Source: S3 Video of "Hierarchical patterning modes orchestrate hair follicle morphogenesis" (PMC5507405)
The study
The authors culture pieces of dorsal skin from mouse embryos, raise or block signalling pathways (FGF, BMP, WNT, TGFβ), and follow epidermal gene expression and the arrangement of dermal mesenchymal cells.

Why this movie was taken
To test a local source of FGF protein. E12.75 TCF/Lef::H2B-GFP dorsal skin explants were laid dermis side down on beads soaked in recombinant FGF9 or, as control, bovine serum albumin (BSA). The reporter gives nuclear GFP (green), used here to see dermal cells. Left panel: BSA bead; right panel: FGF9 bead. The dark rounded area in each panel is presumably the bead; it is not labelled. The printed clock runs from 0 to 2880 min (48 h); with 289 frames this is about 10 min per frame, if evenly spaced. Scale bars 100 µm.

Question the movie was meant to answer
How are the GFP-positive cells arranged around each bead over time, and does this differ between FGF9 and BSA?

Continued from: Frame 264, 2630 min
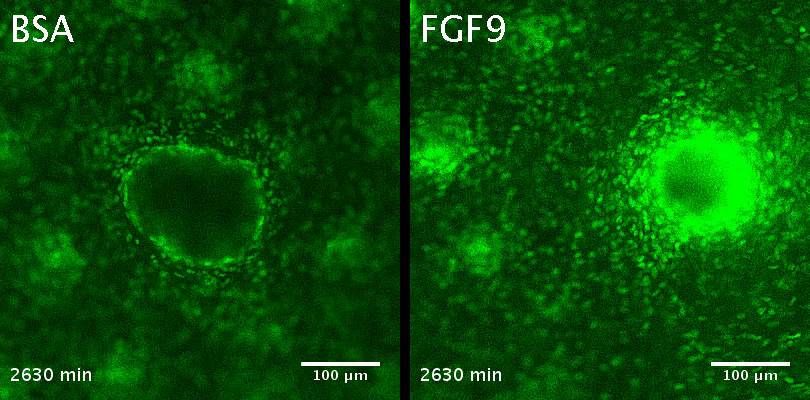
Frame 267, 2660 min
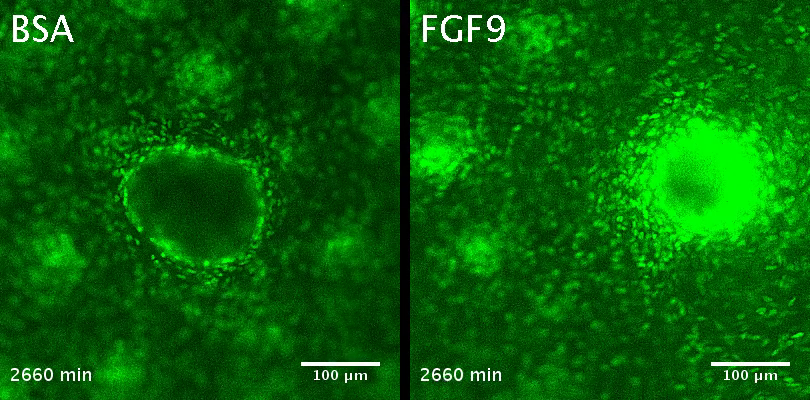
The dermal cells around the FGF9 source keep their aggregate over these 30 minutes, with no sign of a new wave of recruitment. The saturated collar spreads stepwise over the bead, mostly from its upper and right sides, but the bead interior and surrounding tissue brighten in the same steps, so signal or focus is again the likelier cause than cells covering the bead or new reporter synthesis.

Individually recognisable nuclei support this: a bright pair at the upper left, an elongated nucleus on the lower-left flank and the loose group beyond it all stay nearly in place, with no shared movement inward. Such slow, local shifting is what retained, crowded cells would show, probably under continued FGF signalling, though 30 minutes is too short to exclude slow arrivals. The patch below stays sparse.

Cells at the BSA bead keep their thin edge with loose, unlayered nuclei above it, and the distant clusters in both explants hold their positions.

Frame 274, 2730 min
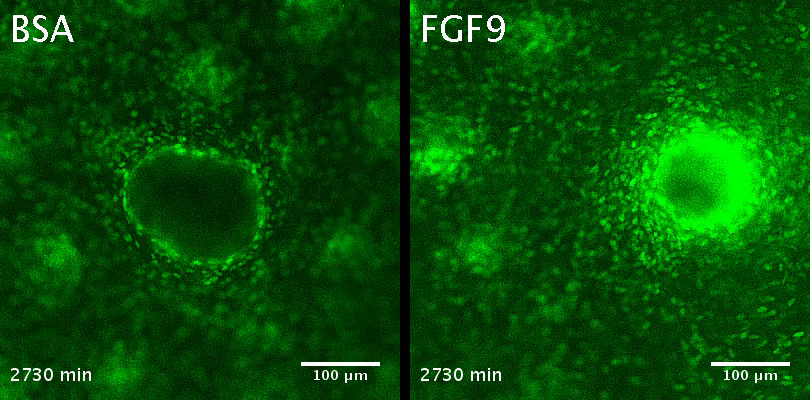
The dermal cells around the FGF9 source keep their aggregate over these 70 minutes, with no convincing arrivals or departures. The saturated band recedes mainly between 2720 and 2730 min as the bead interior and surrounding tissue dim, so this is a signal or focus change, not dispersal or reporter loss. It uncovers separate, crowded nuclei along the collar's upper and lower margins. Nuclei on the left and lower-left flank stay densely packed and shift only slightly, with no shared inward movement, as expected of cells held by crowding and probably continued FGF signalling. The patch below stays sparse.

Cells at the BSA bead also hold position. As the edge haze fades, a thin line of nuclei remains, with elongated nuclei lying parallel just outside its left and lower sides. "Unlayered" was therefore slightly too strong: control cells can align in a row or two, probably by spreading against the bead, but they do not build a dense collar. Distant clusters persist in both explants.

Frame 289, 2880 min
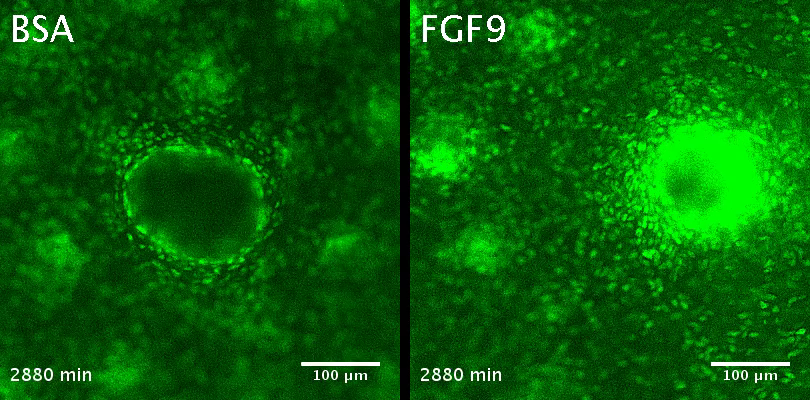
The dermal cells end the 48 hours still aggregated around the FGF9 source, with no clear late wave of recruitment. The saturated band spreads over the bead by about 2800 min and then stays broad, but surrounding tissue brightens too, so cell cover over the bead remains unproven. Nuclei on the left and lower-left flank stay crowded and look rounder and more distinct; the patch below stays sparse. Surrounding nuclei creep inward at about 0.5 µm/h, but so do those around the BSA bead, so this slow drift is not an FGF9 response.

Control cells become slightly more ordered: elongated nuclei now follow much of the BSA bead's outline in two or three loose rows, so my "row or two" was a little low. They probably align by spreading against the bead, without dense packing. Distant clusters persist in both explants, and the one right of the BSA bead looks more compact.

Overall, local FGF9 draws dermal cells in early and the aggregate lasts, as expected if FGF can substitute for a placode signal. Net approach was only a fraction of each cell's wandering, so attraction cannot be separated from raised motility with retention, and there is one bead per condition. In culture, FGF9 sped fibroblast migration equally with or without a gradient (PMC6107334), which favours motility.

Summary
In developing skin, FGF from epidermal placodes helps mesenchymal cells gather into dermal condensates; here an FGF9-soaked bead replaced the placode. At 0 min the dermal cells were mostly dispersed, apart from a partial collar at the FGF9 bead. That collar closed by about 110–160 min, thickened by 320 min and was a dense, multilayered sheath about 30 µm deep by 610 min. Cells moved in to build it: averaged over all sides, surrounding nuclei approached the FGF9 bead at about 1–3 µm/h over the first 14 hours, against roughly zero at the BSA bead. The approach came mainly from the left, because that explant also slid past its bead. Growth slowed after about 900 min, and the collar stayed about 45–50 µm deep from 1130 to 1850 min. Inward drift continued at about 1 µm/h until about 1460 min, then fell to the control level. The aggregate lasted to 2880 min, with local shuffling and modest further filling, as expected if FGF signalling and crowding retain cells. Much of the collar's late flicker was signal or focus.

Cells at the BSA bead never built a dense collar. They formed a thin edge and, late on, a few loose rows following the surface. Separate clusters formed away from both beads, so control tissue could still aggregate.

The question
GFP-positive cells become densely packed in curved layers around the FGF9 bead and stay there, whereas around the BSA bead they form only a thin edge with loosely aligned nuclei outside. The movie answers clearly that these two beads differ: compare 0, 1080 and 1860 min, when FGF9-collar nuclei or the bead outline can still be made out. At 2280 and 2880 min saturation makes layers hard to count.

It answers only partly whether FGF9 is the cause in general. There is one bead per condition, the beads differ in size and the starting arrangements are unequal. Nuclear movements show recruitment, but the net approach is small beside each cell's wandering of about 10–15 µm/h in the first 18 hours. Early nuclei near the FGF9 bead also moved faster than distant ones, though focus differs between them. Attraction therefore cannot be told from raised motility with retention, nor can some division be excluded. Elsewhere, FGF9 beads raised dermal density within 15 µm in 3 h, and FGF9 sped fibroblast migration equally with or without a gradient (PMC6107334).

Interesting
1. Clusters lie apart from one another in both explants and are probably endogenous condensates (moderate confidence). By the end, BSA clusters sit as close as about 90 µm from the bead edge and roughly 150–225 µm from their nearest neighbour. The nearest clear cluster in the FGF9 explant is more than 180 µm from its bead edge, and the ones below the far-left group and above the bead became distinct only after about 1600 min. The FGF9 aggregate might compete for cells, though the field is small and focus is poor there. Condensate and placode markers, with spacing measured around many beads, would test this.

2. The FGF9 collar looks much brighter between 1080 and 2880 min, but both panels brighten after about 2250 min and the collar saturates, so little of this can be read as reporter activity. Relative to surrounding tissue, its outer part does brighten modestly and the bead interior brightens steadily, while the BSA interior stays dark. Crowding, cells over the bead or rising WNT/β-catenin activity could each contribute (low confidence for WNT). Unsaturated three-dimensional imaging per nucleus, a constitutive nuclear marker and a short-lived WNT reporter would separate them.

3. Control nuclei lie along the BSA bead by 2880 min without dense packing. Contact may orient cells while FGF adds recruitment or retention (alignment fairly sure, mechanism a guess). Size-matched beads, FGF receptor inhibition, and tracking with division labelling would test it.

